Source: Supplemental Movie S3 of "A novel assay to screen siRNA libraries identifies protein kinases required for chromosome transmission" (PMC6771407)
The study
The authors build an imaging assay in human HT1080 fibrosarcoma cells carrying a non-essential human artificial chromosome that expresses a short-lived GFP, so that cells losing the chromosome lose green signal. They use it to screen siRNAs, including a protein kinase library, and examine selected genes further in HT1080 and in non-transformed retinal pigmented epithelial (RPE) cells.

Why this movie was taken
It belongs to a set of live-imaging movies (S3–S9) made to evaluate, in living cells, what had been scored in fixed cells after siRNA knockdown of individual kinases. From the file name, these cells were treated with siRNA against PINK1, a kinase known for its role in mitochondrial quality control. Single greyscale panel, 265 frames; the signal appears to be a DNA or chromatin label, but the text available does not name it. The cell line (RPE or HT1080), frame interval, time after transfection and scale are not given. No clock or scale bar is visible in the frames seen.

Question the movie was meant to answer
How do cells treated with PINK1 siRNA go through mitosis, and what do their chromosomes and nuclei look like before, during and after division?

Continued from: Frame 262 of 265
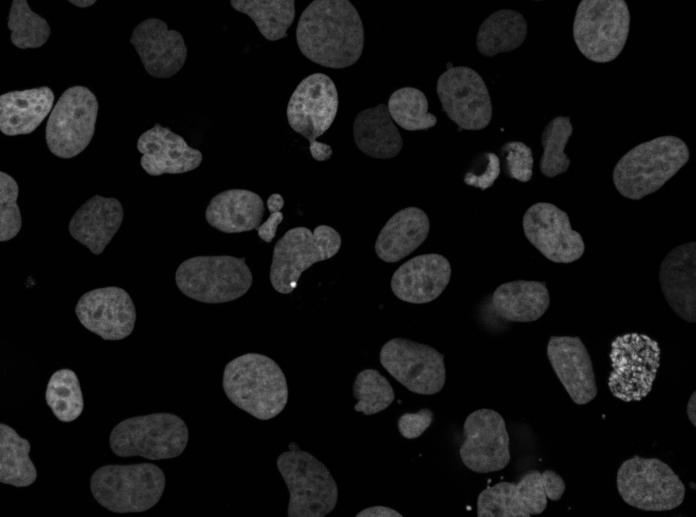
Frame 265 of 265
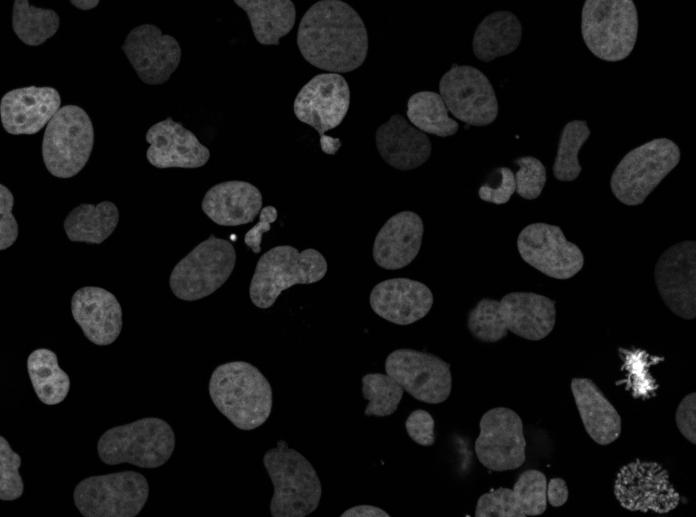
The movie ends with cells still entering mitosis. The right-hand prophase cell has probably broken down its nuclear envelope by frame 263: its threads collapse into an open, two-lobed cluster within one frame, then tighten by frame 265 into a compact mass with projecting arms, presumably as spindle microtubules gather the chromosomes. Its lower neighbour moves from coarse granularity to distinct threads over the same frames, consistent with late prophase. Neither outcome is seen. Beside the lower nucleus where the delayed plate was lost, a hazy condensed streak reappears at frames 264–265; it may be that cell, still undivided, but the gap prevents a firm identification.

The hollow daughter's chromatin still curves around a dark space while its sister smooths, so nuclear rebuilding differs between them. The budded nucleus keeps its narrow neck, so no detachment is shown, and the probable micronuclei remain separate and small.

Overall, these PINK1-siRNA cells usually align and separate their chromosomes, with one clear missegregation, a brief bridge, a brief laggard and one prolonged arrest. Lobes and buds often arise in interphase. Lobed nuclei are far commoner here than in the study's NC movie, which fits an effect of the treatment, but one movie of each cannot establish that PINK1 loss is the cause.

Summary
These human cells condense their replicated chromosomes, align them (presumably on spindle microtubules) and separate sister sets, then rebuild a nucleus in each daughter. Only chromatin is visible, so spindles, envelopes and checkpoint state are inferred. About four cells are in mitosis at frame 1, one already in late anaphase; another mass at the far right stays condensed until about frame 37 and may be arrested or dead. From about frame 41 to 71 the in-focus cells are all in interphase, their nuclei deforming as they migrate. Divisions resume around frame 77 and recur in bursts, notably at frames 188–207 and 217–257. Most followed cells separate their chromosomes 8–12 frames after the envelope probably breaks down; three take about 17–20. One cell enters anaphase at frame 154 and leaves chromosomes outside both daughters; these persist as small bodies to frame 265. Another is condensed from about frame 191 and still has an unsplit plate at about frame 238, then leaves focus. Many interphase nuclei gain or lose lobes and buds without dividing. Two cells are still entering mitosis at the end.

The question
The movie answers this partly. Before division, nuclei range from smooth ovals to lobed or budded forms (frames 1, 56). During division, most followed cells, including lobed ones, align and separate their chromosomes (frames 93–104, 170–182, 200–207, 247–262). The exceptions are one clear missegregation (frames 153–170), a thin bridge that parts within about two frames (frame 102), a brief probable laggard (frame 229) and one prolonged plate (frames 191–238). Afterwards, daughters are smooth, notched or lobed, and one division leaves probable micronuclei (frames 170–265). The study's movie labelled NC, probably the negative control, looks different. Only about 4% of its nuclei have clearly non-convex outlines, against about a third here, though touching neighbours inflate the latter. Four NC divisions took 5–6 frames from breakdown to separation without visible error. Frame interval, cell line and scale are not given for either movie, so slower mitosis cannot be claimed. With one movie of each, no proof of knockdown and one focal plane, rates and a specific PINK1 effect stay unproven.

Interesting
First, interphase nuclei make lobes and buds: one becomes multilobed at frames 56–71, and another buds from about frame 212 and has a narrow neck by frame 262. This suggests a soft lamina or strong cytoskeletal load. I am confident of the shape changes and of the contrast with the NC movie, not of the cause. Lamin staining, actomyosin inhibition and rescue with siRNA-resistant PINK1 would test it.

Second, the missegregating cell enters anaphase from a plate with a projecting clump (frames 146–156), about 11 frames after breakdown, as promptly as its neighbours. A weak third spindle pole, with attachments to two poles that the checkpoint does not detect [PMC2719800], could explain it; so could a weakened checkpoint. The missegregation is fairly certain, the mechanism is not. Imaging tubulin, centrosomes and kinetochores would separate these, and an envelope marker would confirm micronuclei.

Third, one cell stays condensed for at least 45 frames while neighbours divide, suggesting a cell-specific block, either an active checkpoint or failed cohesin release. I am confident of the delay, because the cell can be followed from its prophase, but not of its cause. Mad2 or cyclin B reporters and an Mps1 inhibitor would distinguish them.

